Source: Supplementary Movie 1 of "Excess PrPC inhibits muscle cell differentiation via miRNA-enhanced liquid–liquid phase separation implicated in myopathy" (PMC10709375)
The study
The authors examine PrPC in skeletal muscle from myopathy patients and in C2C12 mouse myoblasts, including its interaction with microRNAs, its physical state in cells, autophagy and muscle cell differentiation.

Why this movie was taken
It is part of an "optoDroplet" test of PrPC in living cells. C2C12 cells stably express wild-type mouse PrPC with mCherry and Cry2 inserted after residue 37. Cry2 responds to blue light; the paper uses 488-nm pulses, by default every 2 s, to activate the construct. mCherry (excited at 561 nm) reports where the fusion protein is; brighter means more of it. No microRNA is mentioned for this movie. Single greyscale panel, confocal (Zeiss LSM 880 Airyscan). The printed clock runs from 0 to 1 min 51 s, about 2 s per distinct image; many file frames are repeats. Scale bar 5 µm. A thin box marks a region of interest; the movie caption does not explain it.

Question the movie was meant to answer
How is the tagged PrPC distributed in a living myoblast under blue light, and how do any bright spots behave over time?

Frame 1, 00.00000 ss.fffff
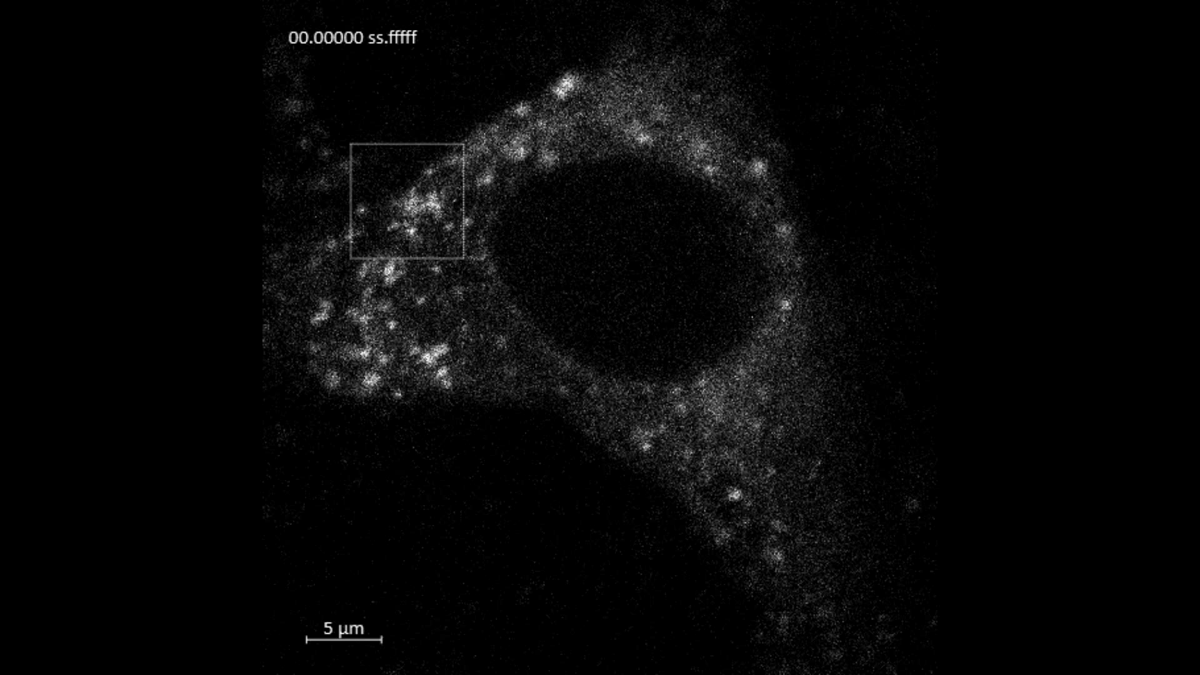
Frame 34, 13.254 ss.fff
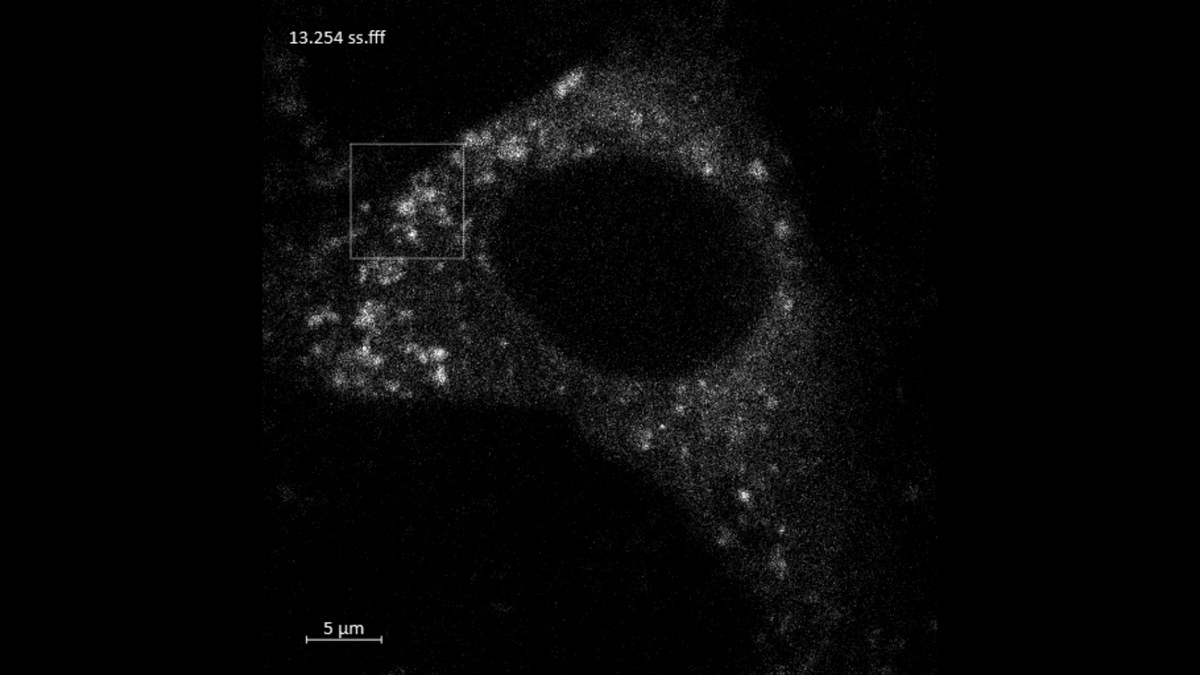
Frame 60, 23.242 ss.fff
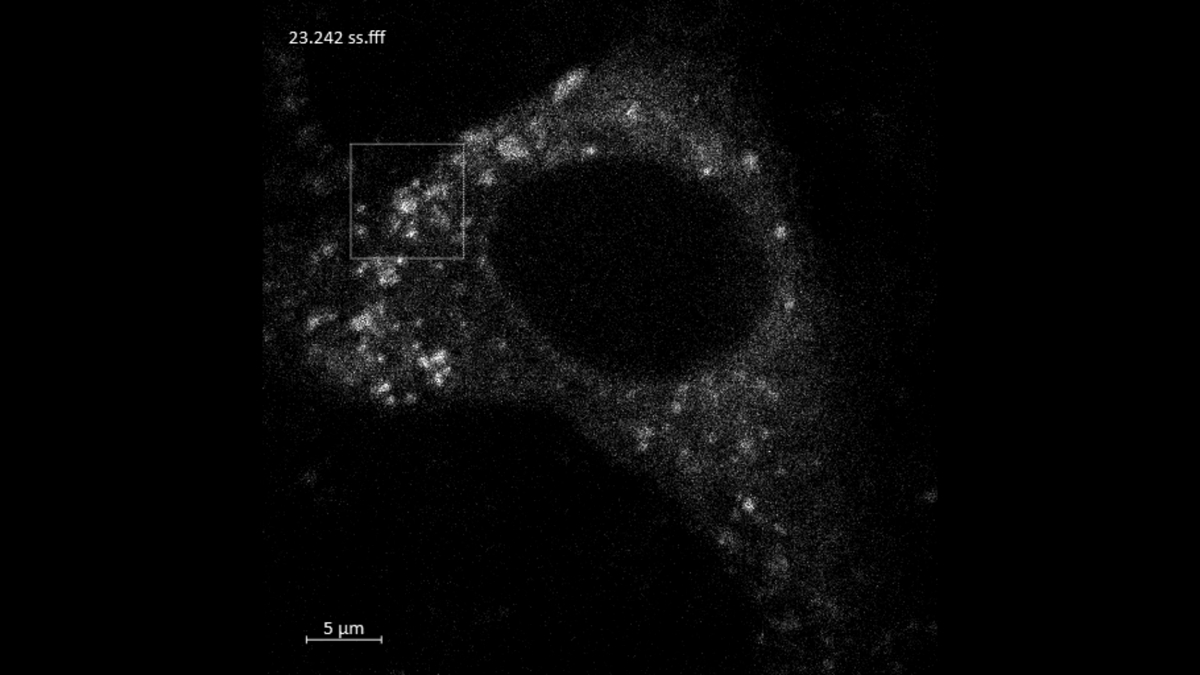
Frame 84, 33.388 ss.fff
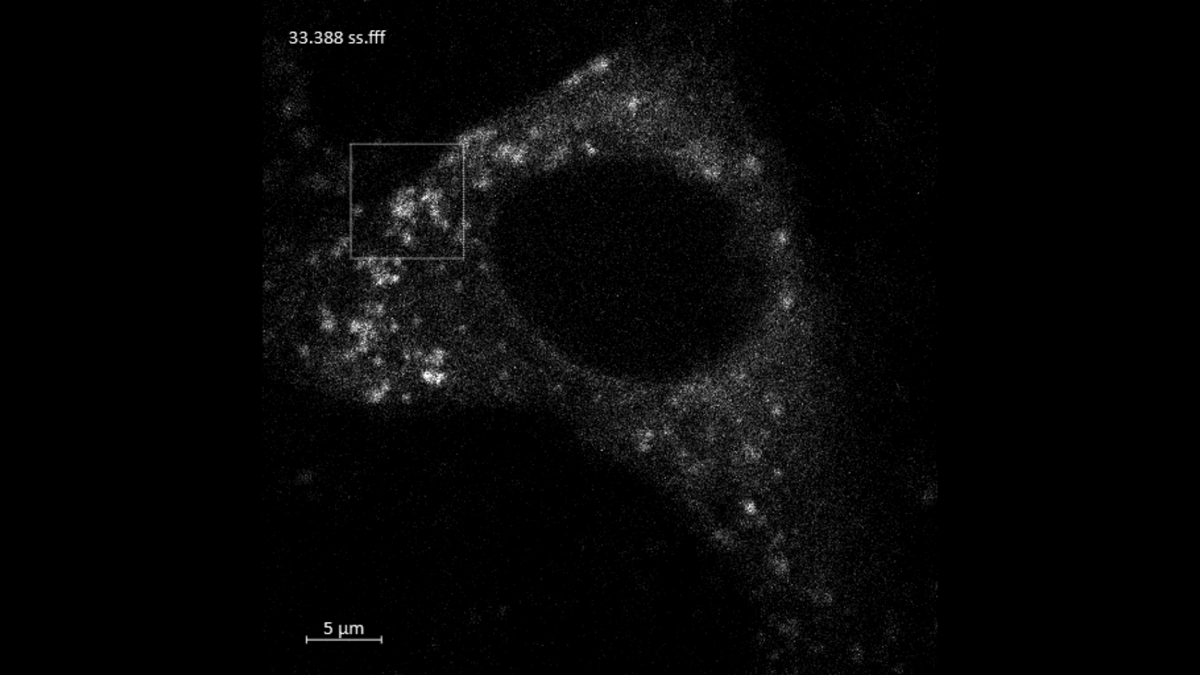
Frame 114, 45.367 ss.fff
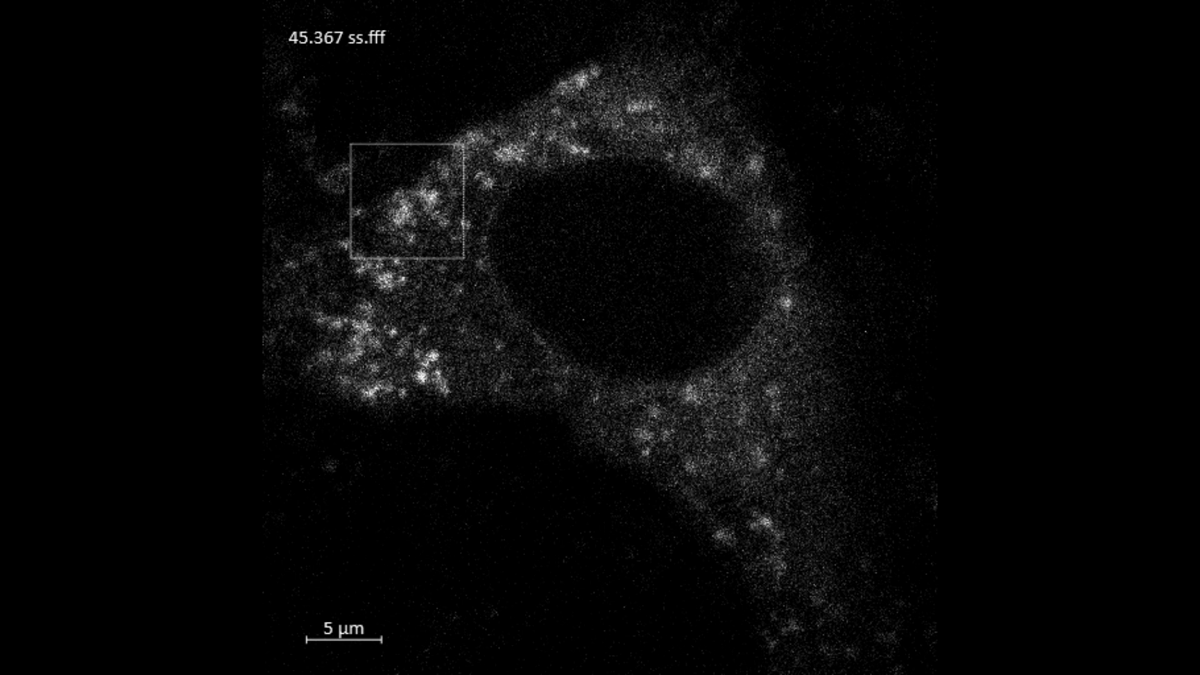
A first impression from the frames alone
No visible wave of PrPC condensation under the stated blue-light regime. Frames: puncta are abundant in the first image, the haze persists to 111 s, and earlier notes measured a level puncta count with slightly falling contrast against the haze. Established: Cry2 oligomerises within seconds of blue light. A light-gated condensate would therefore be expected to gain spots or drain the haze early. Inference: the tagged PrPC may already be at a light-driven plateau, much of it may be membrane-enclosed and unable to respond, or the visible bodies may be trafficking compartments that do not depend on Cry2.

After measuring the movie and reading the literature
Light-controlled prion-protein spots already present at start
In one movie of one cell, offered as an example of light-driven prion-protein droplets, the spots are already there in the first image and no clear build-up follows in 111 seconds, so this movie alone cannot show whether light made them.

What is missing comes first: nothing available shows this cell in the dark, with inactive Cry2, or with an organelle marker, so the cause of the pattern is untested. What can be said concerns one cell in one movie.

The optoDroplet idea is that blue light makes Cry2 stick together, moving a disordered partner from a diffuse pool into droplets. During such an event spots should gain signal and the haze should fall. Here neither is seen. Puncta are abundant in the first of 57 real images. Over 29 s the strong-spot count is flat (+0.2% per 10 s, p=0.84), the punctate share falls slightly and haze rises slightly. Over 111 s spots lose more than haze (9.5% against 3.2%). Two details lean the other way: the first image has 7.6% fewer strong spots, and the boxed region brightens about 10% over 20 s. Punctate mass and haze do not follow. A synthetic wave in which 10% of punctate mass assembles over 5-15 s is clearly detected; 5% is marginal, and a wave finished before filming is invisible. No early burst of new spots appears. Two drops in signal, 25 images apart at lengthened frame gaps, look like acquisition interruptions.

My preferred reading, a little under even odds, is that many bodies are secretory or endosomal compartments. The tag lies at residue 37, behind the signal peptide, and GFP-PrP is known in Golgi and endosomes. Evidence against it is real: the other time-zero Cry2-PrP cell, in Fig. 8c, has brighter puncta at 10 s; hexanediol seems to weaken puncta in Fig. 8k; both Cry2-free PrP cells look hazier with fewer small spots. A plateau reached before filming is the main rival. The first reader's premise also needs softening: mCherry-CRY2 clusters weakly, depending on concentration.

None of the five other movies opened tests light onset. Their signal falls with time, and in Movie 7 the punctate share rises slightly as haze falls by 24%, alongside a similar loss of total signal.

The paper prints this cell with puncta at 0 s, describes light-activated droplets, and uses the movie for fusion. In the passages read it does not discuss the absent wave or a dark imaging baseline. One Methods sentence names the Cry2-less plasmid, and the labels for Movies 6 and 7 conflict.

The observation stands; it is a missing-baseline point, not new biology. A dark 561-nm series before the first pulse, a Cry2-dead mutant and a Golgi/endosome marker would settle it.

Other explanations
(1) Light-driven plateau reached before image 1 (about 30%). For: Fig. 8c suggests a response within 10 s; the two Cry2-free cells have fewer small puncta; earlier exposure while finding the cell is plausible (inference), Cry2 reversal takes minutes (established). Against: Methods state pulses for the duration of imaging, no pre-exposure. Untestable here.
(2) Weak Cry2 drive, so no wave expected (about 15%). For: PMC5482817 reports little clustering of mCherry-CRY2PHR and dependence on concentration; mCherry-Cry2 stays diffuse at 10 s in Fig. 8b. Against: Fig. 8c. This weakens the first reader's premise that Cry2 must visibly cluster within seconds; the puncta still need another origin.
(3) Blue light absent or a Cry2-less construct here (about 5%). The OptoIDR Methods name pBABE-mCherry-PrPC, defined elsewhere as the Cry2-less plasmid; probably a slip.
(4) Focus, bleaching or display hiding a small wave (about 5%). Total falls only 6%; interruptions come at 29 and 79 s, too late to hide an early one; effects below about 5-10% remain possible.

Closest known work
Nearest: PMC10709375 (source, opened): same cell and same 0-s puncta printed; what is left is only the measured lack of a wave and the missing-baseline point. PMC5482817 (opened by keyword): mCherry-CRY2PHR clusters little, clustering scales with concentration, dark cells mostly diffuse; same module family, cytosolic, with dark baselines. PMC2673690 (opened by keyword): endogenous PrPC partly in Golgi, early and recycling endosomes in GT1 cells, and cites GFP-PrP there; no Cry2, no muscle cells. PMC8254114 (opened, my keywords gave no match; abstract opening read): PrP N-terminal domain drives LLPS. PMC12905493, PMC11126799 (not opened, abstract openings): PrP phase separation. PMC8203837 (not opened): Cry2 on a membrane transporter, light-multimerised.

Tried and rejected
Early wave on the strength of the low first-image count (-7.6%): not supported, since punctum mass and haze disagree. Wave triggered at the interruptions (29, 79 s): rejected; count went 107 to 100 and 109 to 102, fraction 0.0703 to 0.0705 and 0.0671 to 0.0655. Early burst of new spots: rejected. Local light effect in the box: its ~10% rise is real in the plot but spots move in and out and Fig. 8d identifies the box as the fusion zoom; not resolved further. Movies 6/7 as Cry2-free controls: rejected, labels conflict. Pixel measurement of Fig. 8c: not done (a check returned nothing), so that comparison is by eye.

